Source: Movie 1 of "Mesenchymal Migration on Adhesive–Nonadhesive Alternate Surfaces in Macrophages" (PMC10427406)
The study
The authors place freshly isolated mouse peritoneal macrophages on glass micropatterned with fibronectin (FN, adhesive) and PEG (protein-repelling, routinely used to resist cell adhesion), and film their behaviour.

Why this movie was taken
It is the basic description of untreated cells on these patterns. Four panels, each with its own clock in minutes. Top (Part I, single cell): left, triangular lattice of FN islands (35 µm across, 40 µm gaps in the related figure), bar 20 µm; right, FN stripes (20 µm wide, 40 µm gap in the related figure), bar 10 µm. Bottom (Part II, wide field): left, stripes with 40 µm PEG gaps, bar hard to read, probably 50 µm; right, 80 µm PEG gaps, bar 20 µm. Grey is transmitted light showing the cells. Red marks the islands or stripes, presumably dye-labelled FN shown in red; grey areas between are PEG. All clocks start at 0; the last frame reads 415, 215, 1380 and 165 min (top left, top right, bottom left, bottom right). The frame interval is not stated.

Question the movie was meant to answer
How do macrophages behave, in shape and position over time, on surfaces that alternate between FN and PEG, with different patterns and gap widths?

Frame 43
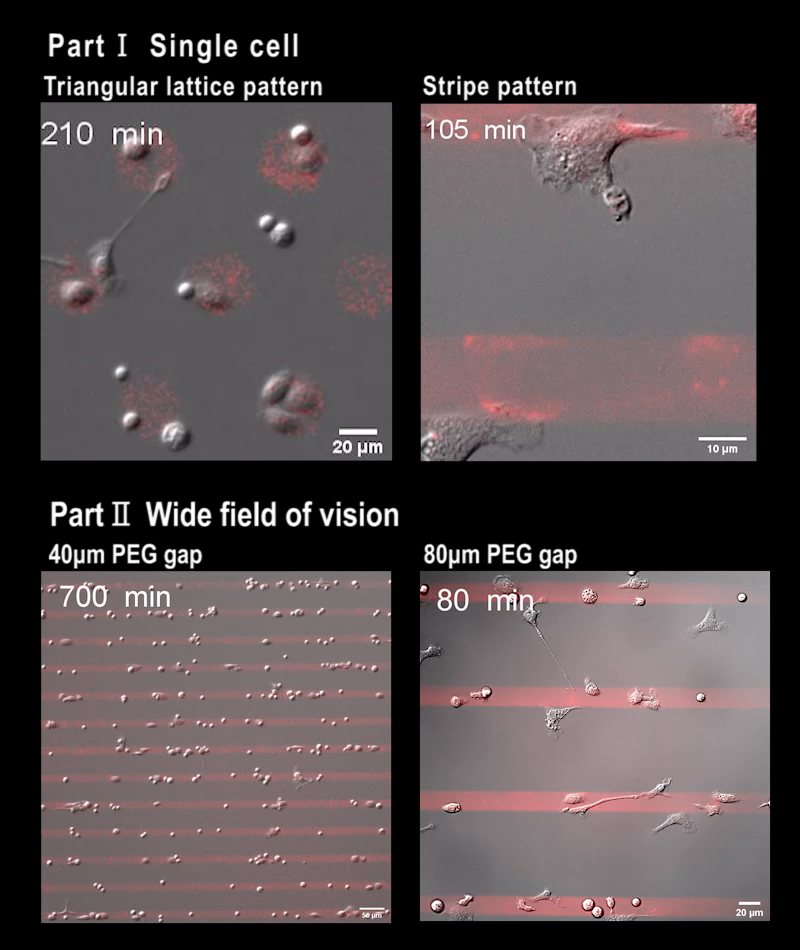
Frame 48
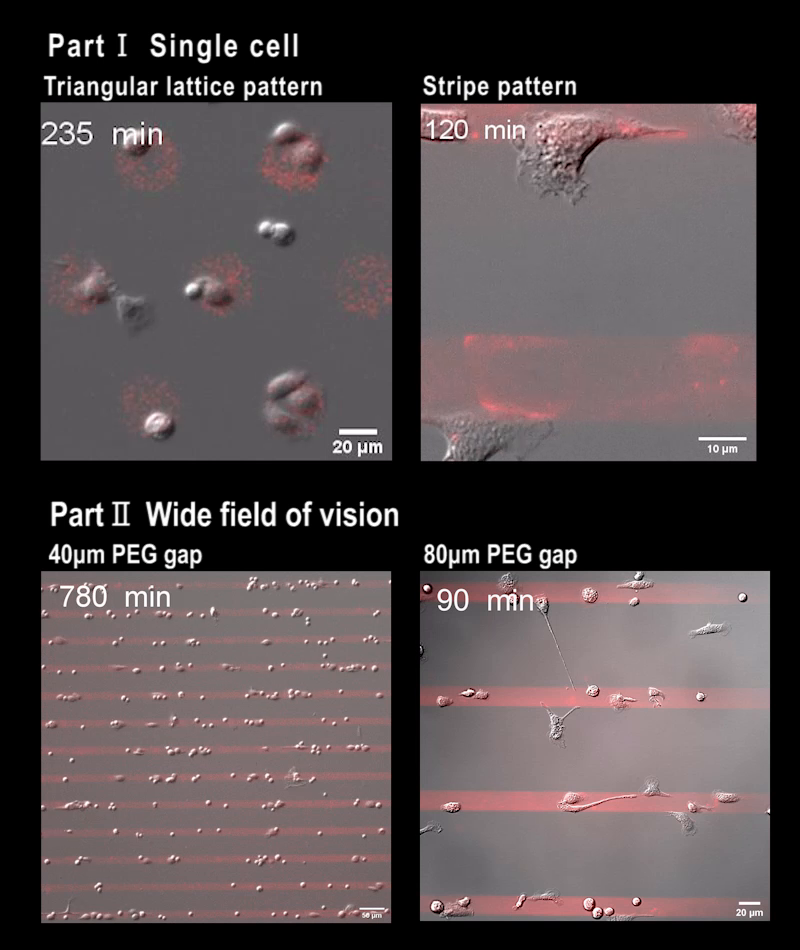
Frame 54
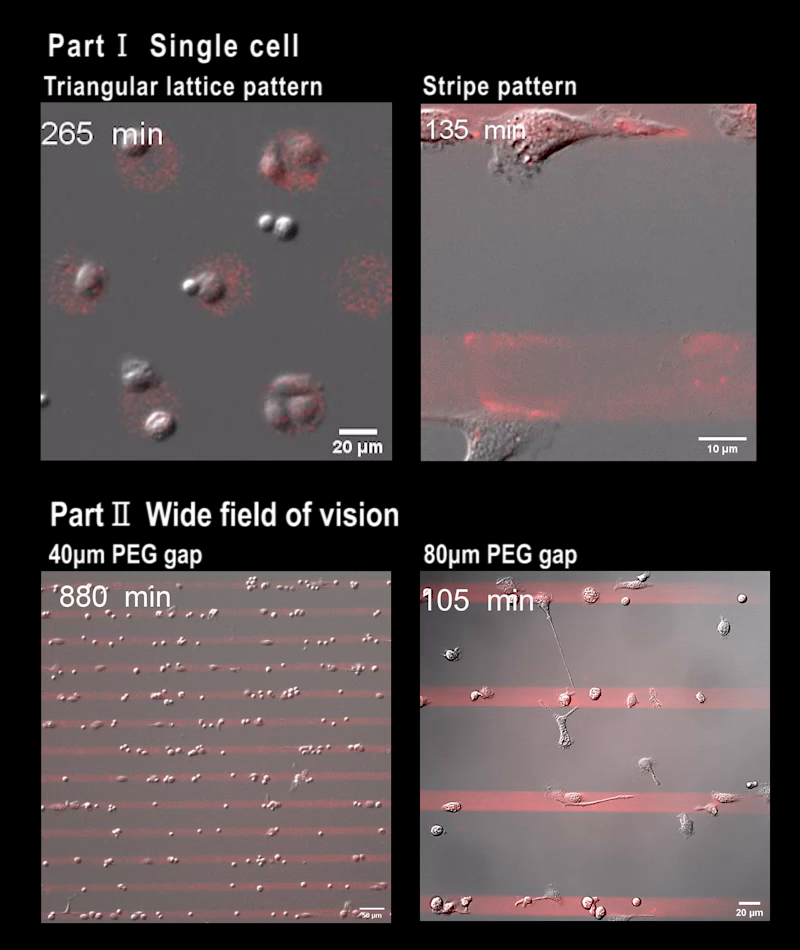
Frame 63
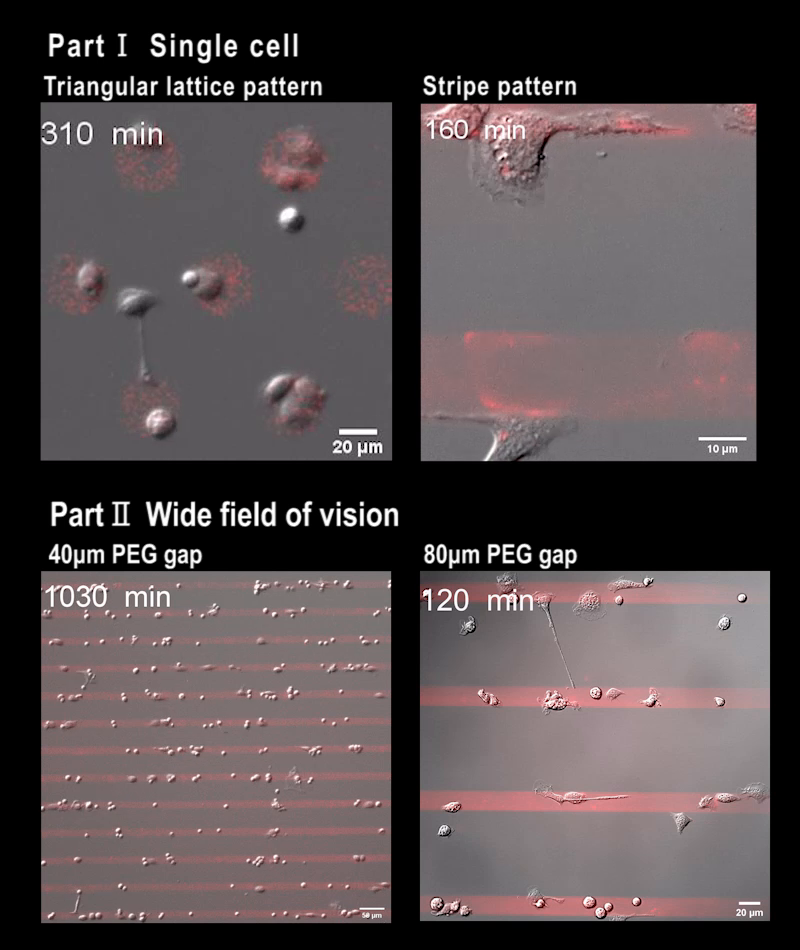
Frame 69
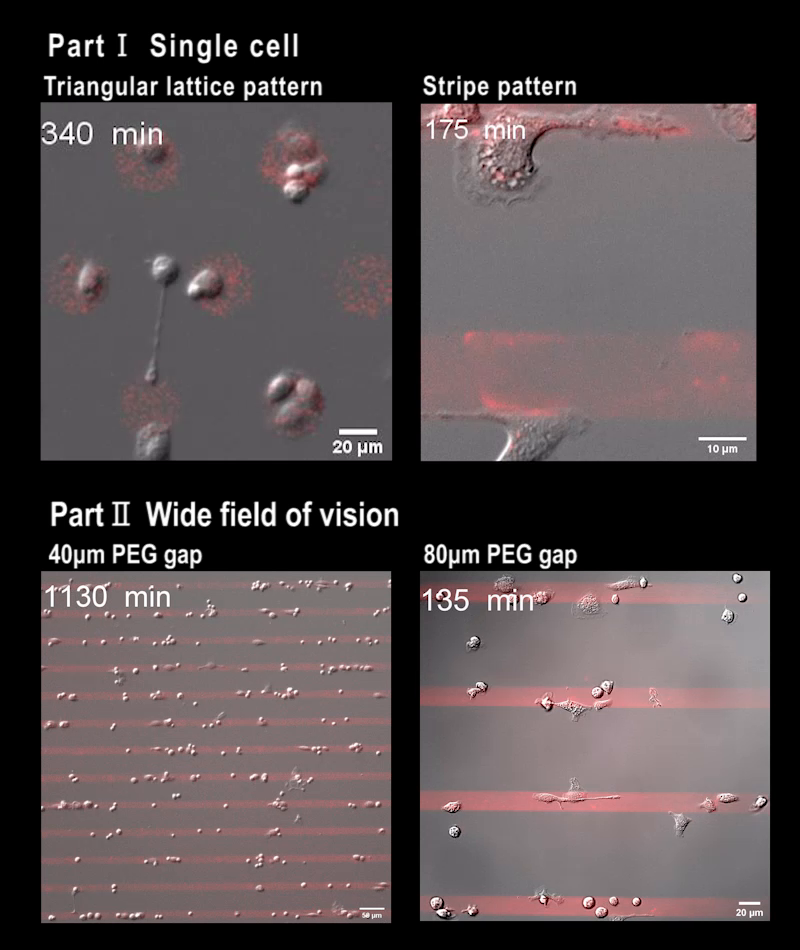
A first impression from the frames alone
A macrophage with free fibronectin beside it moves its body back onto PEG and keeps only an arm on fibronectin. Seen: after crossing and losing its old foothold, the cell does not simply spread along the new stripe. It briefly draws in its PEG margin, then from about 140 min sends its body and ruffled front over PEG to about 20 µm, while a long arm stays along the fibronectin. It began the film in much the same arrangement, with its base on fibronectin and most of its body over PEG. Established: adhesion-guided (haptotactic) migration normally favours the more adhesive surface. Inference: fibronectin may act as a tether for the rear while the front favours, or is less restrained on, a low-adhesion surface, which would be close to reverse haptotaxis. The alternative is random probing by a cell whose stripe is partly blocked by neighbours.

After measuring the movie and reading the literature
Macrophage re-extends over PEG, anchored on fibronectin
After crossing a non-stick gap, one mouse macrophage slowly pushes its body back over the non-stick surface while a trailing arm stays on the sticky stripe, which fits the "anchored behind, probing ahead" behaviour the paper already describes and is not evidence that the cell prefers the non-stick surface.

First, what could not be tested: inward against outward crossing rates, whether this event is random, and podosomes in this cell. The film has one such cell, a stripe cut by the panel edge, and no actin label.

The movement is real (1 of 1 cell). After the old tail recoils, the macrophage draws its PEG margin in from about 19 to 11 µm (105-130 min), then advances to about 21 µm by 210 min, with a halo adding perhaps 1-2 µm. Its granules follow, from a median 0.3 to about 6 µm beyond the fibronectin edge. Drift and repeated frames do not explain it.

Two details change its meaning. The body slides about 14 µm left along the stripe while, by eye, the arm's right end stays put, so the arm is better read as a trailing tail. And under half of the stripe is visible, part of it taken by a neighbour, so 'only an arm on fibronectin' and 'free fibronectin beside it' go beyond the picture.

The arrangement recurs. A second cell in the same panel has it, as do cells in 3 of 5 other movies, S3, S5 and drug-treated S9; S8 is a looser match. One S3 cell goes out, returns to fibronectin, goes out again and returns. Pure PEG leaves cells round (2 of 2 movies).

No preference for PEG is visible at population level. In the 40 µm field 65-73% of strong cell texture lies on the 28% of area that is fibronectin; in the 80 µm field 52-61% lies on 22%. The paper reports that about 36% of cells ever extend and that PEG slows the leading edge. Counter-evidence: cells that do extend mostly stay so for hours in Fig. 1E, the fibronectin share falls slightly with time in the 40 µm field, and this cell moves steadily outward for 80 min. A static distribution also says nothing of rates.

The tether half of the inference is already published: fibronectin adhesion is required, podosomes on PEG support protrusion, and the authors propose that rear adhesion triggers podosomes in front. Fig. 1A shows one cell crossing five times, so leaving fibronectin again after arrival is in print. Fig. 1B uses this cell but stops just after recoil.

I commit to ordinary anchored re-extension (about 75%), perhaps helped by crowding. A local bias of fronts towards PEG in tethered cells stays possible (about 10%).

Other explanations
1. Reverse haptotaxis. For: podosomes are specific to PEG and support protrusion, giving local positive feedback, which is an assumption of the authors' model; extended cells stay extended long in Fig. 1E. Against: FN enrichment in 2 of 2 wide fields (static, so it does not give crossing rates and includes cells that never leave); S3 cell returns to FN; slower edge on PEG (0.68 vs 0.92 µm/min); pure PEG does not hold cells spread. Net preference about 3%; local front bias in a tethered cell about 10-15%, close to the paper's own mechanism. 2. Crowding: a neighbour on the left of the stripe deflects the cell outward. For: it appears at about 130-140 min as outward movement resumes. Against: on its first crossing the same cell left a stripe with visible free FN. Untested contributor, about 30%, not exclusive. 3. Drift, splice or display artefact: lateral drift small, edge motion corrected, repeats dropped. About 1%. 4. Passive spreading after tail release: the margin first draws in (19 to 11 µm) and then advances with ruffles and moving granules. About 5%.

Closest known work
PMC10427406 (source; opened): same cell, same anchored-rear and PEG-front arrangement, repeated crossing, podosome mechanism and random locomotion; left as new is only the undescribed second excursion of this one cell (1 event). PMC7511357 (T-Plastin bridges ECM gaps; passages opened; nearest other paper opened): HUVEC protrude from FN over 4-16 µm non-adhesive gaps; differs in cell type, smaller gaps and, in the passages read, no body moving over PEG. PMC7357833 (contact guidance from gap avoidance; abstract only): cells on FN lines avoid gaps, the opposite tendency. PMC12392504 (two-state micropatterns; abstract only): a framework for testing rates, but with adhesive bridges. Two searches for reverse haptotaxis found no macrophage PEG/FN case, a limited search.

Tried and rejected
First texture outlines flooded the gap because compression noise varies between frames; replaced by a per-frame threshold, which also finds the earlier bridging cell spanning the full gap (front at 40.9 µm, its ceiling). First granule tracking was contaminated by the clock text; redone below the FN edge. Automatic arm-tip tracking hit the search limit in every frame and was discarded. The S3 front measurement saturated at the top of its box, so S3 rests on frames read by eye and Fig. S2C. First wide-field measure was too loose; a stricter one with shifted masks was used.

